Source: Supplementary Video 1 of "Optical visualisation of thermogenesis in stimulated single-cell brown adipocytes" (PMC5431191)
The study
The authors test a small-molecule fluorescent dye, ERthermAC, as a way to follow heat production in individual brown adipocytes in culture, using mouse and human cells and comparing it with other measures of cell metabolism.

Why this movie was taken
It is the main live recording of the dye in mouse cells given an adrenergic stimulus. The cells are WT-1, an immortalised mouse brown preadipocyte line, differentiated into adipocytes in a glass-bottom dish. Red is ERthermAC, which accumulates in the endoplasmic reticulum; in a calibration on fixed cells it was dimmer at higher temperature. Cells were equilibrated in medium at 25 °C. Isoproterenol (a beta-adrenergic agonist, final 10 µM) was added 5 min after imaging began; the addition is not marked in the two frames seen. Single panel, confocal, 60× oil objective, one image every 20 s for about 2 h; clock (h:min:s) at top left. Scale bar 20 µm.

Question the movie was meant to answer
Does ERthermAC fluorescence in individual cells change after isoproterenol, and if so, in which cells, when and how?

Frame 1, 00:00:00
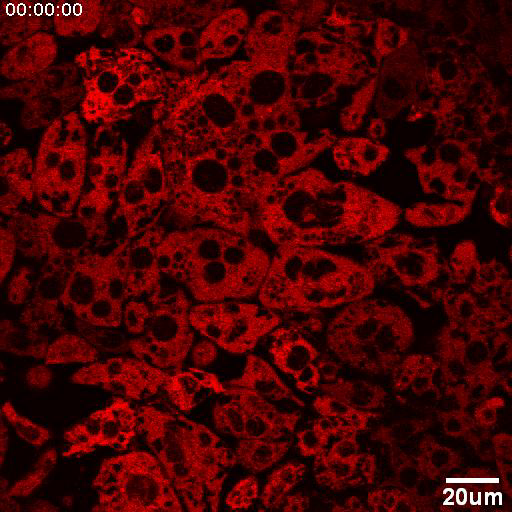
These are differentiated WT-1 brown adipocytes, cells that burn stored fat to make heat. In brown fat generally, a beta-adrenergic agonist raises cAMP and activates PKA, which drives lipolysis at the lipid droplets. The freed fatty acids fuel the mitochondria and activate UCP1, which lets protons leak back across the inner membrane so that respiration releases heat instead of making ATP. ERthermAC sits in the ER, which lies close to both droplets and mitochondria, and it dims as it warms, so isoproterenol-driven thermogenesis should appear as a loss of signal within a cell.

At time zero the cells are unstimulated, with isoproterenol still 5 min away. Most are well differentiated: ER-rich cytoplasm is packed around many round, dye-excluding spaces, from tiny vacuoles to some about 10 µm or more across. The numerous small ones are most likely lipid droplets, the fuel reserve, while some larger ones may be nuclei, which the dye would also spare. Cells already differ severalfold in brightness, a ragged, droplet-filled cell outshining its neighbours. That probably reflects dye loading, ER density or depth in focus as much as temperature, so each cell must be compared with its own baseline.

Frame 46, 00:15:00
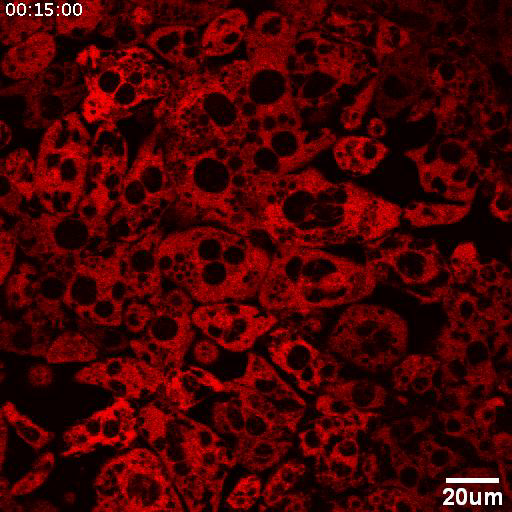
Ten minutes after isoproterenol, the adipocytes show no clear thermogenic dimming. Receptor signalling and cAMP production normally begin within a minute or so, so PKA and lipolysis are probably already active, though ERthermAC reports neither. A lag is expected: in WT-1 adipocytes given the same dose, mitochondrial pH first fell slightly for 17 ± 10 min before the abrupt activation step [PMC5518710]. Here the ER signal stays within about 10% of each cell's starting level, and the bright, droplet-filled cells remain the brightest. Either mitochondrial heat output has yet to build up, or the warming is too small to see by eye.

The fat stores also look largely intact, but the biggest dye-excluding space is not fat. A transmitted-light view of the broad central cell (Supplementary Video 2) shows that its largest space is the nucleus, with lipid droplets arranged around it, unchanged so far. Small round spaces become sharper in several cells all at once at about 0:05, together with a slight step in brightness. That is a focus shift at drug addition, not droplet remodelling.

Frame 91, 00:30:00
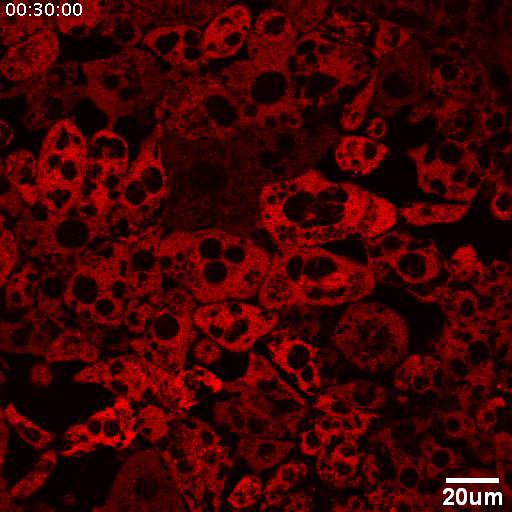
Individual adipocytes now lose ERthermAC signal one after another, each within minutes, while most of their neighbours hold theirs. The ragged bright cell, formerly the brightest, begins at about 0:18, 13 min after isoproterenol. Its droplet-filled flank fades before the opposite lobe, and the drop is nearly complete by 0:23. A large cell at the lower edge follows by about 0:25, and the broad cell above the three-space cell falls between 0:23 and 0:29. The droplet-rich cell above that one has been dimming since about 0:25.

The staggered onset and sharp cell borders point to a switch inside each cell. In other WT-1 recordings, a sudden ERthermAC drop crosses each cell as mitochondria depolarise [PMC5518710], which fits UCP1 activation. Heat alone is a strained explanation, though: the loss is three- to fourfold, whereas a related ER thermometer changes by only 3.9% per °C [PMC4204065], and heat should spread quickly into touching neighbours. The fading cells also become nearly uniform, and the ragged cell pulls back, opening gaps beside it. In the broad cell, transmitted light (Supplementary Video 2) shows droplets and nucleus still in place as their dark outlines blur in the dye image. The blurring is therefore not fat consumption; ER reorganisation, dye release or membrane damage could cause it.

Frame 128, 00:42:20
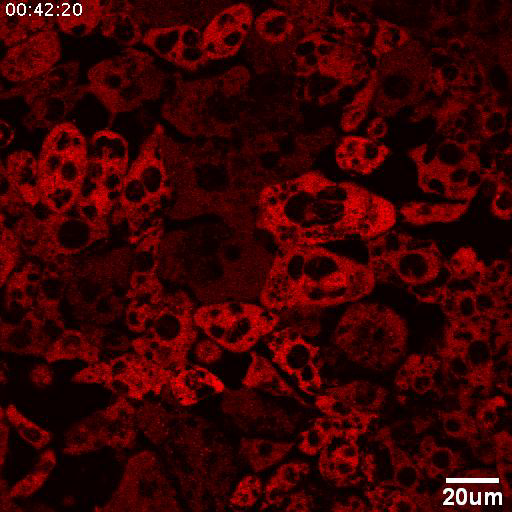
The wave of cell-by-cell ERthermAC loss is at its broadest, with more cell area switching between about 0:30 and 0:35 than in any other five minutes so far. Many switches are abrupt: the three-space cell and its left-hand neighbour both begin near 0:30, and the three-space cell is nearly dark by 0:34. Cells near the top and several below the centre fade in the same period, some over ten minutes or more. The bright ragged adipocyte at the lower left holds until about 0:37, then falls over some seven minutes. The large bright cell beside the centre and the left-hand cluster still keep their signal, so general bleaching does not explain it.

As the three-space cell fades, two of its round spaces blur and the third shrinks within a few minutes. These may be droplets or nuclei; either way, the change is too fast for lipolysis to empty spaces this large, so ER rearrangement, swelling or membrane failure is more likely. Dark gaps also open between some faded cells, supporting a shape change. The broad early fader rebounds from about a quarter to a third of baseline. That could mean partial cooling after an initial burst, but dye redistribution or altered cell height is equally possible.

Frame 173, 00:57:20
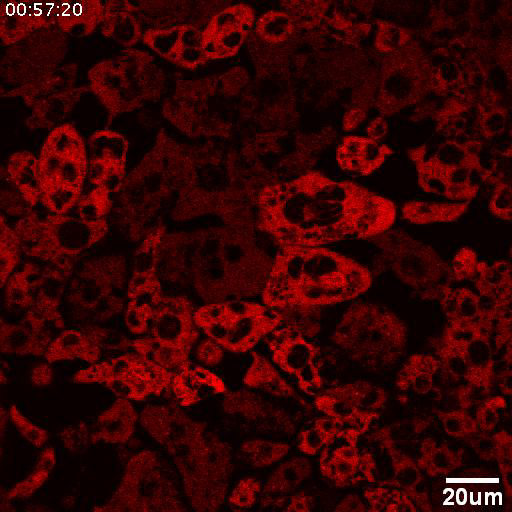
More adipocytes switch to the low-ERthermAC state, 38-50 min after isoproterenol, so cells sharing the same stimulus differ mainly in when, or whether, they respond. The pointed two-space cell beside the left-hand cluster starts dimming at about 0:43 on the clock and is nearly dark by 0:48, its round spaces blurring as it fades, while the oval cells next to it stay bright. A single-space cell to the right of centre fades over a similar period, and a droplet-rich cell near the top holds until 0:50, then is dark by about 0:54. The round cell in the gap right of centre responds differently: it dims gradually, down to about 60% of baseline, so not every cell switches abruptly.

Cells that faded earlier do not return to baseline. That could mean sustained thermogenesis, but lasting dye loss or ER damage would look the same. The three-space cell shows dark round spaces again within its faint cytoplasm, which supports temporary blurring or displacement rather than complete loss of its contents. The large bright central cell still holds its signal and big spaces; it may be weakly responsive or simply late.

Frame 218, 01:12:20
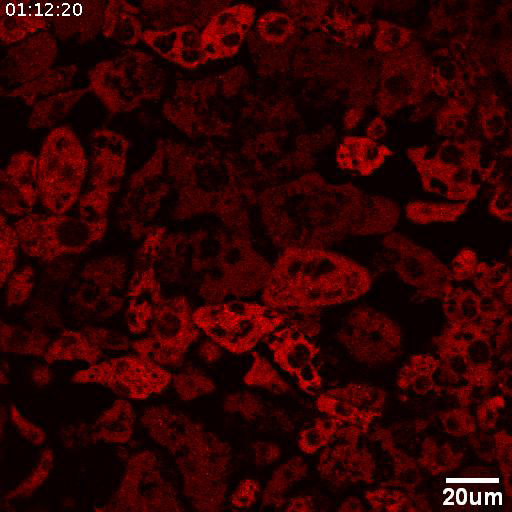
Late-responding adipocytes are still losing ERthermAC signal 53-67 min after isoproterenol. The large bright central cell was late rather than unresponsive: it begins at about 0:58, its droplet-rich end fading before the other, and is nearly as faint as the early faders by about 1:07, its big spaces blurring. A small bright cell below and to the left drops between about 1:01 and 1:07, and part of the droplet-rich cluster toward the lower edge falls sharply after 1:08.

Other responses are graded. The tapered cell just below the central one holds until about 1:06, then loses roughly a sixth of its signal in three minutes and pauses as its spaces blur. The left-hand oval cell has lost about a fifth of its signal by 1:12, and the elongated cell beside it about a third. The round cell in the gap keeps fading while its profile narrows. Cells on the same schedule can therefore differ in speed, through milder heating or slower dye and ER changes. Several small, droplet-rich cells stay bright, perhaps because their receptor signalling or UCP1 is lower, though neither is measured. Early faders remain well below baseline, so lasting heat and lasting dye loss still cannot be separated.

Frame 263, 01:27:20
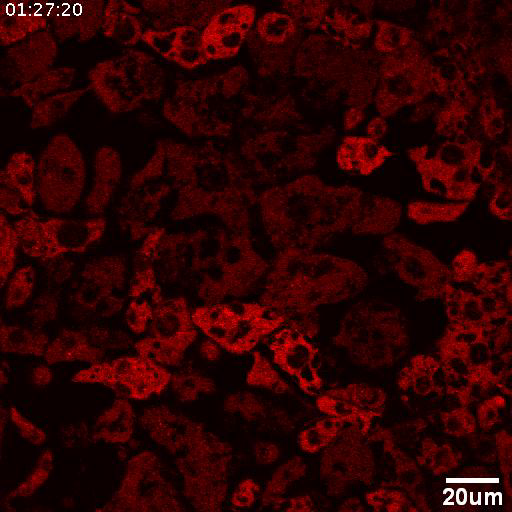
The adipocytes that were only partly dimmed at 1:12 go on to lose more of their ERthermAC signal, 67-82 min after isoproterenol. The elongated cell leads, reaching its floor by about 1:20, and the oval cell beside it follows by about 1:22, then stays low. The tapered cell below the central one declines steadily, from about three-quarters of baseline to about half at 1:27, and is still brighter than its faded neighbours. Loss over ten to twenty minutes thus ends in much the same low state as the quick switches, at least in the first two cells.

The elongated cell also loses its round spaces, narrows and draws back, leaving gaps around it. Warming alone would not explain that remodelling, so contraction, loosened adhesion or injury probably contributes to some of the dimming. The round cell in the gap, after narrowing and fading, abruptly widens again and partly brightens at about 1:18, a sign of swelling or re-spreading in that cell rather than of temperature. The single-space cell touching the oval and elongated cells keeps its signal, as do the small droplet-rich cells, which again argues against bleaching and for a cell-autonomous switch. Early faders still show no clear recovery.

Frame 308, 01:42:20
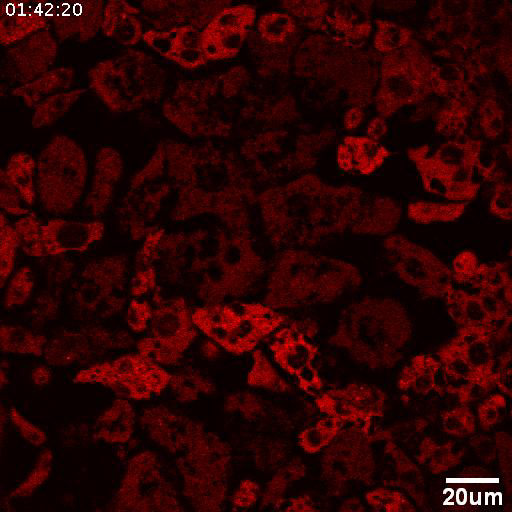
The wave of cell-by-cell switching has mostly run out: 82-97 min after isoproterenol, no large adipocyte makes the steep ERthermAC drop seen earlier. The tapered cell below the central one is the last still falling, from about half to a little over a third of baseline by 1:35, after which the population has settled into low-signal and high-signal cells. The central pair of bright holdouts still keeps clear round spaces, while the lower-left droplet-rich cell stays bright with only small ones left. These cells either lack some part of the response or have not reached its threshold. The faded cells stay low. If heat alone kept them dim, they would need continuous fuel oxidation and proton leak for up to about 80 min, so lasting dye loss or ER damage remains a serious alternative.

Some faded cells are still remodelling. The faint round cell in the gap right of centre changes from mottled, with several spaces, to a smoother disc by about 1:35, and regains a little signal. The tapered cell draws in its blunt end. Swelling or altered adhesion could explain these changes, and the slight brightening need not mean cooling.

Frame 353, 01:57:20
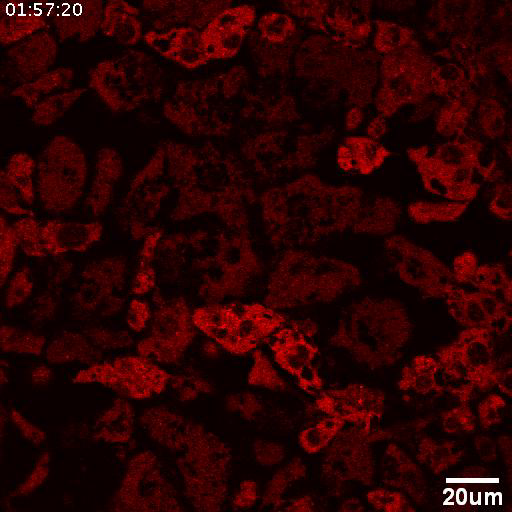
The adipocytes stay split into low- and high-ERthermAC groups 97-112 min after isoproterenol, with no new steep drop among the large cells. Whatever flips the switch has either already acted or not been reached in the holdouts, and the early faders still do not recover. Lasting heat and lasting dye or ER change therefore remain unseparated.

Change is now slow and graded. The single-space cell beside the left-hand oval one dims by about a tenth and its space becomes less distinct; the large-space cell left of the central bright pair and parts of the droplet-rich cluster at the right edge also soften. The central pair stays bright while its round spaces continue a slow shrinkage. Slow lipolysis could shrink droplets without a detectable dye response, but some spaces are probably nuclei. Overall sharpness of the field stays steady, which makes a general focus shift less likely, though individual cells may change height.

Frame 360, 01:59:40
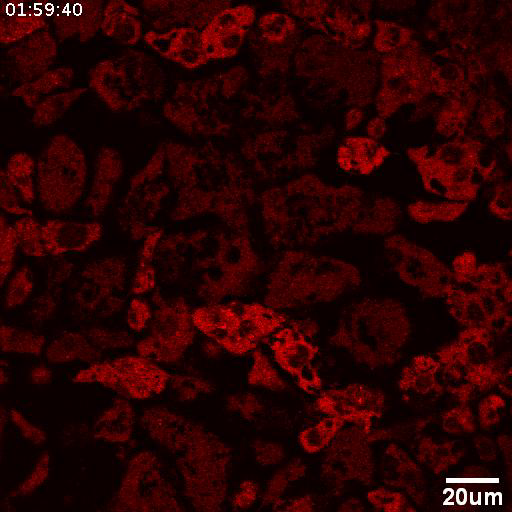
The adipocytes hold their two ERthermAC states to the end of the recording, almost 115 min after isoproterenol. No cell switches or recovers in these last two minutes: the droplet-rich holdouts stay bright, the faded cells stay faint, and the single-space cell beside the left-hand oval one barely changes. Small differences in the round spaces are no larger than frame-to-frame variation, so they say nothing about fat use.

Across the movie, then, ERthermAC signal does fall after isoproterenol, but cell by cell, with onsets from about 13 min after addition in the earliest large cells to a little over an hour after addition in the last. That pattern fits a threshold within each cell, perhaps set by differences in receptor signalling, fatty-acid supply or UCP1; in other WT-1 recordings the ERthermAC drop accompanies mitochondrial depolarisation [PMC5518710]. The steep, lasting loss, typically to between a sixth and two-fifths of baseline and often with blurred outlines or altered shape, leaves heat unseparated from dye loss or injury; unstimulated and UCP1-deficient cells, and reversal on cooling, would help test this.

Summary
Brown adipocytes turn stored fat into heat. In brown fat generally, beta-adrenergic signalling through cAMP and PKA releases fatty acids, which fuel mitochondria and activate UCP1. ERthermAC reports only the last step, indirectly, by dimming in the ER as it warms.

Isoproterenol went in at 0:05, and at 0:15 the cells were still near baseline. The ragged bright cell dropped first, at about 0:18-0:23, followed by the broad central cell (0:23-0:29), the three-space cell (0:30-0:34) and the large bright central cell (0:58-1:07). The oval cell near the left fell at about 1:09-1:22, and the tapered cell below centre slowly from 1:06 to 1:35. Switching was most widespread at 0:30-0:35. Many drops took 4-9 min, while a few were slower. By 1:42 the cells had largely settled into faint and bright groups, with only modest dimming afterwards. Faded cells often lost crisp outlines, and some drew back. Several rebounded slightly within minutes, but none I followed returned to baseline.

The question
Partly answered. ERthermAC fluorescence does fall after isoproterenol, cell by cell, with onsets from about 13 to 64 min after addition. About 60% of the initially stained area ends below 60% of baseline; about a quarter stays above 80%, mostly in small or droplet-rich cells. Comparing 0:00 with 0:30 shows the first responders; 1:12 shows the central cell faded and the tapered cell still fairly bright; 1:42 shows the tapered cell faded too. Bright holdouts at 1:59:40 argue against uniform bleaching or focus drift as the main cause. The movie alone does not show that isoproterenol caused the change, because it has no vehicle control and only a 5-min baseline. In a separate WT-1 study, vehicle did not change mitochondrial pH over 60 min, while isoproterenol produced a delayed mitochondrial depolarisation with a matching ERthermAC drop [PMC5518710]. None of this shows that heat alone caused the loss.

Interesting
1. Touching cells keep sharply different signals for many minutes, and faded cells lose roughly 60-85% of their signal. Conduction should relax heat within a cell in milliseconds, and even the slower relaxation measured in cells takes only seconds [PMC13219429]. A related ER dye changes by 3.9% per °C [PMC4204065], and an uncoupler warmed brown adipocytes by only 1.6 °C [PMC5635136]. I am fairly confident that warming alone is insufficient. The companion JC-1 movie (Supplementary Video 3) shows mitochondria depolarising cell by cell over a similar period; the paper's supplement puts the pH effect on the dye at only about 8.5%. Test with a temperature-insensitive ER marker, fluorescence lifetime, and UCP1-null cells.

2. Round outlines blur as cells fade, and some dark spaces later reappear (three-space cell, 0:57). In transmitted light the broad cell's droplets and nucleus remain to the end, with stronger contrast after its switch (Supplementary Video 2), so the droplets were not used up. An ER sensor in another stimulated cell abruptly changes from a smooth network to puncta as its droplets gain contrast (Supplementary Video 7). ER fragmentation with a change in cell shape is therefore a likely contributor, but injury is possible. Test with z-stacks and a membrane-integrity dye alongside an ER marker.

3. Cells sharing one stimulus begin to respond up to about 50 min apart or not at all, and holdouts are often small and droplet-rich. This could reflect a threshold set by receptors, lipolysis or UCP1. The variation is clear, but the link to cell type is tentative. Test with a cAMP reporter, forskolin, and UCP1 staining of the same cells afterwards.

